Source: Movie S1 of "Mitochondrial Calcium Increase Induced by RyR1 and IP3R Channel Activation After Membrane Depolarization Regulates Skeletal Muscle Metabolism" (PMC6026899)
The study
The authors isolate single adult skeletal muscle fibres from the flexor digitorum brevis foot muscle of C57BL6/J mice and ask how depolarising the fibre's surface membrane relates to mitochondrial calcium and metabolism, and what role intracellular calcium release channels have.

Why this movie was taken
It is part of the basic description of the mitochondrial calcium sensor in these fibres. The muscle was electroporated in vivo with CEPIA3mt, a sensor targeted to the mitochondrial matrix (brighter when calcium rises), and fibres were isolated a week later. Single panel: a crop of one live fibre by confocal microscopy, fluorescence in pseudo-colour. The stimulus is depolarisation, in the matching figure with 65 mM potassium; contraction is blocked with BTS. In these experiments images were generally taken every 1 s, with about 50 s of baseline, and the uncoupler FCCP was added at the end. Whether the file covers all of this, its exact frame interval and its scale are not stated.

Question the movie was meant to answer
Does mitochondrial sensor fluorescence change during the recording, and if so when, where and for how long?

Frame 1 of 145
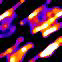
This is a small piece of an adult mouse flexor digitorum brevis fibre, in which mitochondria sit among the myofibrils, many of them close to the calcium release sites of the sarcoplasmic reticulum (SR). In skeletal muscle generally, depolarisation spreads down the T-tubules, the voltage sensor Cav1.1 opens RyR1 in the SR, and calcium floods the myoplasm. Some then enters the matrix through the mitochondrial calcium uniporter, driven by the negative inner-membrane potential, where it can stimulate dehydrogenases and match ATP supply to demand. High potassium should trigger this sequence while BTS, which blocks myosin, keeps the fibre from shortening. The recording asks whether matrix calcium follows, and for how long.

The fibre is probably at rest, since the protocol starts with a baseline, though one frame cannot prove it. CEPIA3mt is confined to rod-like mitochondria sharing a common orientation, some joined by thin, dimmer bridges, while the spaces between them, presumably myofibrils and cytosol, are nearly dark, as expected for a matrix-targeted sensor. The mitochondria differ widely in brightness, but with a single-wavelength sensor this may reflect expression, matrix volume or focal depth as much as calcium. Each must therefore be compared with its own baseline, and the brightest, already near the top of the display scale, may hide a rise.

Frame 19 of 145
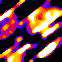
Matrix calcium is probably rising in most of these mitochondria together. CEPIA3mt brightens in the large cluster, in the fainter mitochondria across the gap from it, in the small isolated profile and in the lower cluster, while most spaces between stay dark, so the signal is still coming from the matrix. The group across the gap and the isolated profile both roughly double, at a similar rate. The climb is nearly steady; only the large cluster jumps, between frames 1 and 2. That would fit uniporter uptake outpacing sodium-dependent efflux, with matrix calcium accumulating over many frames rather than following each release. The spindle-shaped mitochondrion was already at the display ceiling and cannot reveal a rise.

So early a climb weakens my guess of a resting baseline: the file may start after the potassium application, or the fibre may drift before it. Flickering of thin links suggests small focus changes, which could explain the first jump, and matrix alkalinisation could add to the brightening, since such sensors are pH-sensitive. Whether the signal holds or falls back will help separate these.

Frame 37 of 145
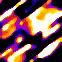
Matrix calcium probably keeps climbing in all the groups that can still report it, with no sign yet that efflux has caught up. CEPIA3mt rises at about the same pace as before in the group across the gap, in the isolated profile and in the lower cluster, all noisily. A small extra step comes at about frames 30 to 33, in the dim core of the large cluster and across the gap at the same time, and is partly given back at frame 34. By frame 37 most of the large cluster sits at the display ceiling and its dimmer core carries the remaining gain.

A step shared by separate mitochondria is likelier to reflect a common cause, such as a fibre-wide change in calcium supply or a slight focus shift, than local differences in uniporter activity. Focus does contribute, because the thin link below the isolated profile brightens and fades again. CEPIA3mt has low calcium affinity, so the ceiling in bright mitochondria is probably a display limit rather than a saturated sensor. Continued uptake would require that the inner membrane is still polarised, but a pH contribution remains possible.

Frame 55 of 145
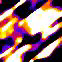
Matrix calcium probably goes on accumulating in every group at once. The dim core of the large CEPIA3mt cluster fills in gradually and is near the display ceiling by about frames 49 to 52, so that cluster can barely report any further gain. The fainter mitochondria across the gap and the isolated mitochondrion brighten at nearly the same pace as before, and the lower cluster continues its rise until its dimmer part nears the ceiling by frame 55. No mitochondrial group shows a sustained fall, so net uptake still exceeds efflux.

The absence of a step does not argue against a potassium response. In the study's recording of a whole fibre at one frame per second, the same sensor is flat or slightly falling for about 40 s and then ramps up over roughly a minute without a jump. What is missing here is the flat baseline, so this file probably begins after the fibre was depolarised, although drift cannot be excluded. The link below the isolated mitochondrion strengthens but flickers, probably because a thin connection or neighbouring mitochondrion moves through focus; it does not demonstrate fusion or calcium passing between mitochondria.

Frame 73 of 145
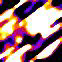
Matrix calcium is probably still accumulating, with the clearest gain in the initially dim mitochondria, which still have room below the display ceiling. Across the gap from the large cluster, CEPIA3mt fluctuates until about frame 64, then rises through frames 67 to 73 until much of that group nears the ceiling. The large cluster is already clipped and cannot show whether its calcium is rising or steady. The bridge between these groups is the least clipped and keeps rising at close to its earlier pace, so the apparent slowing elsewhere may be partly the ceiling. No group falls persistently, so net calcium loss is not evident where the sensor can still report it.

A thin, dim profile lengthens in the upper dark space by frame 58 and persists, and the isolated mitochondrion edges up. These weak signals are probably faint mitochondria gaining calcium or entering focus, rather than sensor leaking into the cytosol, because neighbouring spaces stay dark. The connection below the isolated mitochondrion still flickers, so focus changes remain a concern. Continued slow brightening without a flat baseline leaves the time of potassium application unresolved.

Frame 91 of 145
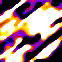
Matrix calcium is probably high and still rising slowly where CEPIA3mt can report it. The bridge between the large cluster and the group across the gap climbs steadily through the interval, as fast as before, and nears the display ceiling by frame 91; the thin profile in the upper dark space also strengthens unevenly. The group across the gap gains only a little more, but much of it is clipped, as are the large cluster and most of the spindle-shaped mitochondrion, so their apparent steadiness does not establish a calcium plateau.

No group falls persistently. In skeletal muscle, voltage-activated SR release tends to inactivate during maintained depolarisation, so a lasting matrix signal could reflect slow sodium-dependent efflux as well as continuing uptake. In the study's paired recording of this sensor with the potential dye TMRE, the dye fades while matrix calcium stays high, so uptake drive may also be weakening here, though nothing in this movie reports it. There is no sign yet of the calcium loss that FCCP could cause.

The links below the isolated mitochondrion and beside the lower cluster weaken and return within a few frames, too reversibly to suggest fusion; small focus shifts are likelier, and may contribute to the brightening bridge.

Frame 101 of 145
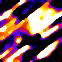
Matrix calcium probably begins to fall here, in the first drop shared by nearly all the mitochondria. CEPIA3mt holds near its peak until about frame 97. At frame 98 the isolated mitochondrion and the lower cluster start to dim, the faint link beside the lower cluster fades, and the clipped area of the spindle-shaped mitochondrion shrinks by about a third. The group across the gap follows by frame 100, and the large cluster leaves the display ceiling by frames 100 to 101, as expected if it was clipped far above the range.

The loss averages about nine times the speed of the climb, so a change in conditions is likelier than efflux slowly catching up. FCCP is the better candidate: it collapses the potential that drives uptake, lets calcium leave the matrix, and can dim the sensor by acidifying it. In the study's paired recording, the sensor falls just as abruptly at the moment TMRE collapses, which ending the depolarisation would not produce. Washout of potassium, letting sodium-dependent efflux win, remains possible because this movie carries no potential signal. The mitochondria keep their positions, which argues against large movement, but a focus shift could still contribute. Whether the fall persists should help separate these.

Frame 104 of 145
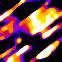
Mitochondria keep losing CEPIA3mt signal, so the drop is not single-frame flicker and matrix calcium is probably still falling. The group across the gap dims steadily, its bridge to the large cluster fades from frame 102, and the faint profile in the upper dark space is gone by frame 104. The large cluster comes off the display ceiling from its upper edge into its core. That core was dim before its surroundings clipped, so it may simply hold less sensor or calcium than they do. The spindle-shaped mitochondrion is still clipped along its middle; having narrowed at the start of the fall, it changes little now, which cannot tell whether the loss there has paused.

Efflux now appears to exceed uptake, as expected if the driving potential has been removed, most likely by FCCP, or if the calcium supply has ended; matrix acidification could also contribute. The lower cluster's dimmer part brightens at frames 102 to 103 but is back down by frame 104, so small focus shifts still contribute. Fading links are probably dimming mitochondria, rather than mitochondrial fission.

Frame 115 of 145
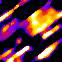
Matrix calcium is probably still falling, but about five times more slowly than in the first drop. The large cluster loses CEPIA3mt signal gradually, leaving only patches at the display ceiling. The group across the gap and the isolated mitochondrion fluctuate on the way down and are clearly dimmer by frame 115. The spindle-shaped mitochondrion, which I could not read while it was fully clipped, also loses: its clipped area shrinks by about a third between frames 104 and 115, so it follows the others.

A fast drop followed by a slow tail fits FCCP. In the study's paired recording, where TMRE collapses within about ten seconds, the same sensor halves in about the same time and then keeps sinking for about another minute, so a slow tail is no argument against an uncoupler. It does not prove it either: in other mouse fast fibres, matrix calcium also leaves in several phases after stimulation, with rate constants near 0.2 per second and slower (PMC3789688), partly through the sodium-calcium exchanger. Bleaching could add to the slow dimming but would not explain the abrupt onset.

The bridge briefly strengthens at frame 113 before fading again, so focus shifts still contribute.

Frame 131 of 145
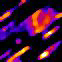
Matrix calcium is probably falling in every mitochondrion here, and most now lie below the level at which the recording began. The spindle-shaped one keeps losing its clipped area, from its rim inward, until only a small bright core remains at frame 131, and the long rod of the lower cluster does the same and is clear of the ceiling by frame 131. The large cluster dims progressively, its core again darker than its rim, while the group across the gap fluctuates down to weak CEPIA3mt signal.

The late unclipping of the brightest mitochondria does not mean they lost calcium late, because their rims have been shrinking since the first drop and their middles began above the display range. Sinking under the starting level is hard to explain by recovery after potassium alone, unless the file began with calcium already raised, and fits FCCP better: no uptake drive, calcium release and an acidified matrix. Bleaching could add. Two small steps, at frames 120 to 121 and 130 to 131, affect nearly everything at once, so defocus may contribute, and the bridge flickers as it fades.

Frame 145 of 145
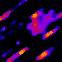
Matrix calcium probably keeps falling in all the mitochondria and is near a low level when the recording ends. CEPIA3mt declines almost continuously, the large cluster changes little after about frame 140, and the group across the gap fades to faint spots. The rods and the bridge flicker on the way down, so focus still contributes, but the loss outlasts it.

The group across the gap and the isolated mitochondrion, which were below the display ceiling at the start, now sit at less than a fifth of their starting signal, and the spindle-shaped mitochondrion, clipped at the start, is clearly below the ceiling. Simple recovery after potassium would not readily explain that unless the file began with calcium already raised. FCCP fits better, through lost uptake drive, calcium release and matrix acidification, which the uncoupler causes in other cells (PMC6443863). In the study's paired recording, the sensor likewise ends at about 40% of its resting baseline once TMRE has collapsed. Bleaching may add.

Overall, the sensor signal rises slowly until about frame 97, falls quickly to about frame 104, then slowly to the end. The shape matches a potassium response followed by FCCP, but with no stimulus marks in the file that remains an inference.

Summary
In skeletal muscle, depolarisation makes Cav1.1 open RyR1 in the SR. Mitochondria take up part of the released calcium through the uniporter, driven by their negative inner-membrane potential, and NCLX returns it to the myoplasm. Here the elongated mitochondria begin with unequal CEPIA3mt signals. Matrix calcium probably rises from the first frames to about frame 97, nearly together in the separate groups: the group across the gap, the isolated mitochondrion and the fainter part of the lower cluster each reach half of their gain by about frames 29–33. The large cluster, brighter at the start, reaches the display ceiling by about frame 52. At frame 98 the signal starts to drop in nearly all mitochondria, falls fast to about frame 104, roughly nine times the speed of the climb, then declines slowly to frame 145, ending below its starting level in most. Uptake therefore probably exceeds efflux first and loses later. The study's legend attributes the rise to depolarisation. FCCP best explains the fall: in the paired recording of this sensor and TMRE, an equally abrupt drop with a slow tail comes as the potential collapses. Without stimulus marks or a stated frame interval, neither is proved here.

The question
The movie answers this partly. CEPIA3mt fluorescence clearly changes: compare frames 1, 55 and 91 for the rise, 97 and 104 for the fast fall, and 115 and 145 for the slow one. The rise lasts about 97 frames, the fast fall about 7 and the slow fall about 41. All occur within mitochondrial profiles across this crop, while most intervening spaces stay dark. Both the rise and the onset of the fall are largely shared between groups; differences in when they reach or leave the display ceiling mostly follow their starting brightness. Duration in seconds cannot be given, and a true plateau or peak cannot be measured because the large cluster and the spindle-shaped mitochondrion are clipped. No resting baseline is visible. Focus, matrix pH and bleaching may contribute.

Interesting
First, most mitochondrial groups rise in step, but the bridge between the large cluster and the group across the gap gets halfway only by about frame 47, and a thin profile appears at frame 58. These may be mitochondria with slower uptake, blur from bright neighbours, or structures drifting into focus. I am fairly sure of the delay and unsure of its cause. Unclipped imaging in z-stacks, repeated after uniporter knockdown, would test it.

Second, the large cluster's core starts as dim as the group across the gap yet gains faster, about 3.6 against 2.3 display levels per frame at first, and is dim again at the end. It may hold more uptake capacity or receive more calcium, or pick up blur from its clipped surroundings. A calcium-insensitive matrix marker and a potential dye would separate these.

Third, the signal ends well below where it began, including in mitochondria that were never clipped at the start. Starting calcium may already have been raised, or acidification or bleaching may have dimmed the sensor. I am confident of the dimming, less of how much is calcium loss. A matrix pH sensor, an unstimulated bleaching control and FCCP given alone would help.

